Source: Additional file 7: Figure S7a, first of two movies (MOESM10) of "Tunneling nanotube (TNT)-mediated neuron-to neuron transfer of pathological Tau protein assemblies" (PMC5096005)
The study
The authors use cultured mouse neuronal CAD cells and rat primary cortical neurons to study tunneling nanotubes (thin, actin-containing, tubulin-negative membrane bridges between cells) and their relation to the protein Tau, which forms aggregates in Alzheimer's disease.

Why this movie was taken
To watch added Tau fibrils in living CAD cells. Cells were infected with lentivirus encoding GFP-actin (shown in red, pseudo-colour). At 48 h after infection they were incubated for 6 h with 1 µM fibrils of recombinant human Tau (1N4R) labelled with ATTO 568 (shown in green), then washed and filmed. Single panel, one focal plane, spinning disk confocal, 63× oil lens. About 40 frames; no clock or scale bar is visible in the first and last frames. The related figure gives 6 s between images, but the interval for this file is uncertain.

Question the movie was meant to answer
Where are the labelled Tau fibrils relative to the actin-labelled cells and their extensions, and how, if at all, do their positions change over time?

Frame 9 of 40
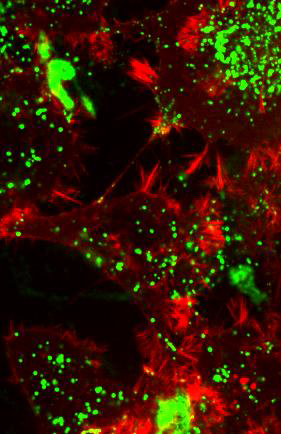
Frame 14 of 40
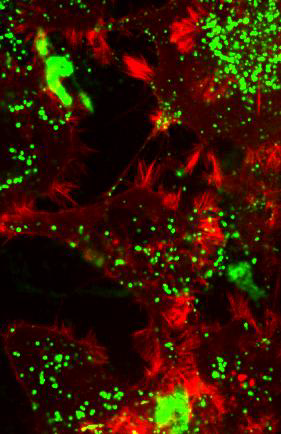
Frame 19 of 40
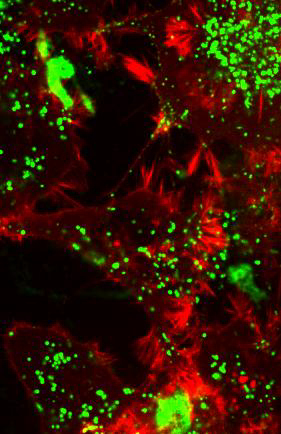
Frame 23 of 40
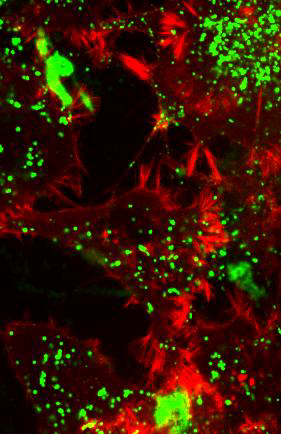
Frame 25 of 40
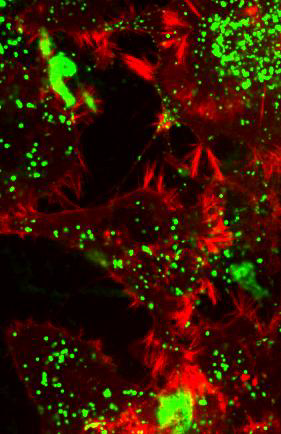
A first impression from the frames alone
A compact actin patch opens into an arc that travels outward like an actin wave. Seen: a small diffuse GFP-actin patch lies beside the Tau cluster from the first frames. It becomes rounded and radial around frames 11-16 and broadens around frames 17-22. By about frame 23 it is an arc, which shifts progressively toward the cell margin and reaches it as a comb of radial bundles in frames 32-40. The zone behind it looks darker in actin late on. The earlier notes called this a fringe being built at the edge, but the sequence looks more like a front moving from the interior to the edge. Established: circular dorsal ruffles and basal actin waves expand from a focal patch and leave a zone of lower actin. Inference: the heavily loaded cell may host an excitable actin wave or circular ruffle, which could take part in macropinocytosis or build a new lamella. The background does not mention this.

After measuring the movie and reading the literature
Actin wave crosses one Tau-loaded cell
In one nerve-like cell holding many added Tau fibrils, a small actin patch opens into an arc that sweeps outward, leaves actin about as it was before, and becomes a comb of bundles at the cell edge; this looks like a known kind of travelling actin wave, and a role for Tau is untested.

First, the limits. This is one measured event in one cell of one movie. The tests that would name the mechanism (z-stack or TIRF, reporters, inhibitors) or tie it to Tau (matched Tau-free cells) cannot be run on these files, and no repeat was found: of four other movies opened, two are renderings of this field and two are unmatched nanotube-formation movies with edge fans only.

What is seen is clear. In the upper-right CAD cell a small GFP-actin patch beside the Tau cluster becomes radial, opens into an arc, crosses over 45 pixels of thin cytoplasm and ends as a comb of bundles at the margin. After registration and masking of Tau spots, radial kymographs show an oblique band in each lower-left sector. The peak moves outward in 4 of 4 sectors by one method and 6 of 7 by another. A pixel-by-pixel fit is slower and looser (1.01 px/frame, r 0.83), so the speed is best given as 1-2 pixels per frame. The first reader was right that this is a front rather than a fringe built in place.

The darker zone behind the front needs correcting. At a fixed radius all seven sectors return to within 4 grey levels of their starting value. That weighs against a second labelled lamella sliding across, though three sectors end slightly brighter. It also leans towards a ventral pulse over a circular dorsal ruffle, since ruffles are described with depletion behind them. With GFP-actin in one plane that is inference.

A second patch in the same cell also moves outward and fades near the margin. The margin advances after arrival in one sector but was already advancing in another, so the wave is not shown to drive protrusion. Tau spots are neither clearly swept nor collected. A left-hand cell also has a moving edge patch, which counts against a special role for this cell's Tau.

At about 0.2 um per pixel, inferred from S7c and Fig 7b, the front moves at 2-4 um/min, close to ventral waves at 1.6 +/- 1.1. The Fig 6a bar would make it about three times faster, outside that match.

The parts of the paper read do not mention it; Fig 6a shows the finished comb without comment.

Verdict: a real travelling actin front, most likely a known kind of actin wave. Only the setting is new, and a link to Tau is untested.

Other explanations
(1) Circular dorsal ruffle, about 0.3 (within the wave explanation). For: patch opens to an arc, stalls at the edge, two fronts join. Against: no depletion seen, radial bundles, no closure.
(2) A lamellipodium sliding over or under a thin neighbour, about 0.1. For: comb texture like CAD edge fans; three of seven sectors end about 3-4 grey levels brighter. Against: the others end within 3 levels up or down, and a second labelled layer should add signal everywhere behind the front. A very thin or weakly labelled layer is not excluded.
(3) Bundles appearing in place at the margin, below 0.03. Against: moving peak in 4 of 4 and 6 of 7 sectors.
(4) Focus change through a fringe already there, about 0.02. Against: Tau-spot sharpness fluctuates together in three regions without a trend; baselines before and after are alike.
(5) Drift, bleaching or compression, below 0.01. Travel of over 45 px far exceeds the drift.

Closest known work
Nearest: PMC3206032 (passages opened). Spontaneous ventral F-actin waves in U2OS and other mammalian cells, 1.61 +/- 1.06 um/min, also visible by spinning disk. Same: spontaneous moving front, and similar speed if 0.2 um/px holds. Differs: not neuronal, no fibrils, farther from the edge.
PMC4289068 (opened): fibroblast CDRs start from points, stall at edges with depletion behind, fuse or annihilate. Same: opening, stalling, joining. Differs: depletion, closure.
PMC5481797 (opened): CDRs as bistable fronts; suggests that pulses with the same state on both sides may be relevant to ventral waves.
PMC6705860 (opened): microglial dorsal waves, about 2.5 um/min, moving inward.
PMC5896171 (opened): aggregated Tau entry into human neurons largely actin-independent, against a simple wave-to-uptake link.
PMC5741660 (abstract only): actin waves along neurites.
What is left as new: only the setting, one such wave in a CAD cell holding Tau fibrils. My searches found no such report, but they cover titles and abstracts only.

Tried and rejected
Tau spots swept or collected by the front: 3.7 before, 4.7 at the peak (54 spots), 4.1 per 1000 px-frames long after; no clear trend. Trough below baseline: not found in the swept zone. Travelling-front index: also scores ordinary edge fans (r2 up to 0.80 in MOESM8, 0.91 at the left-cell patch), so it is not specific. Radial test at three other origins: mostly no signal; one central sector r 0.41; one left-cell sector r 0.97 over only 10 radii, probably the edge patch, so the test is not fully specific either. An interior bright streak in a MOESM8 cell (frames 26-46) stays roughly in place and is not counted.

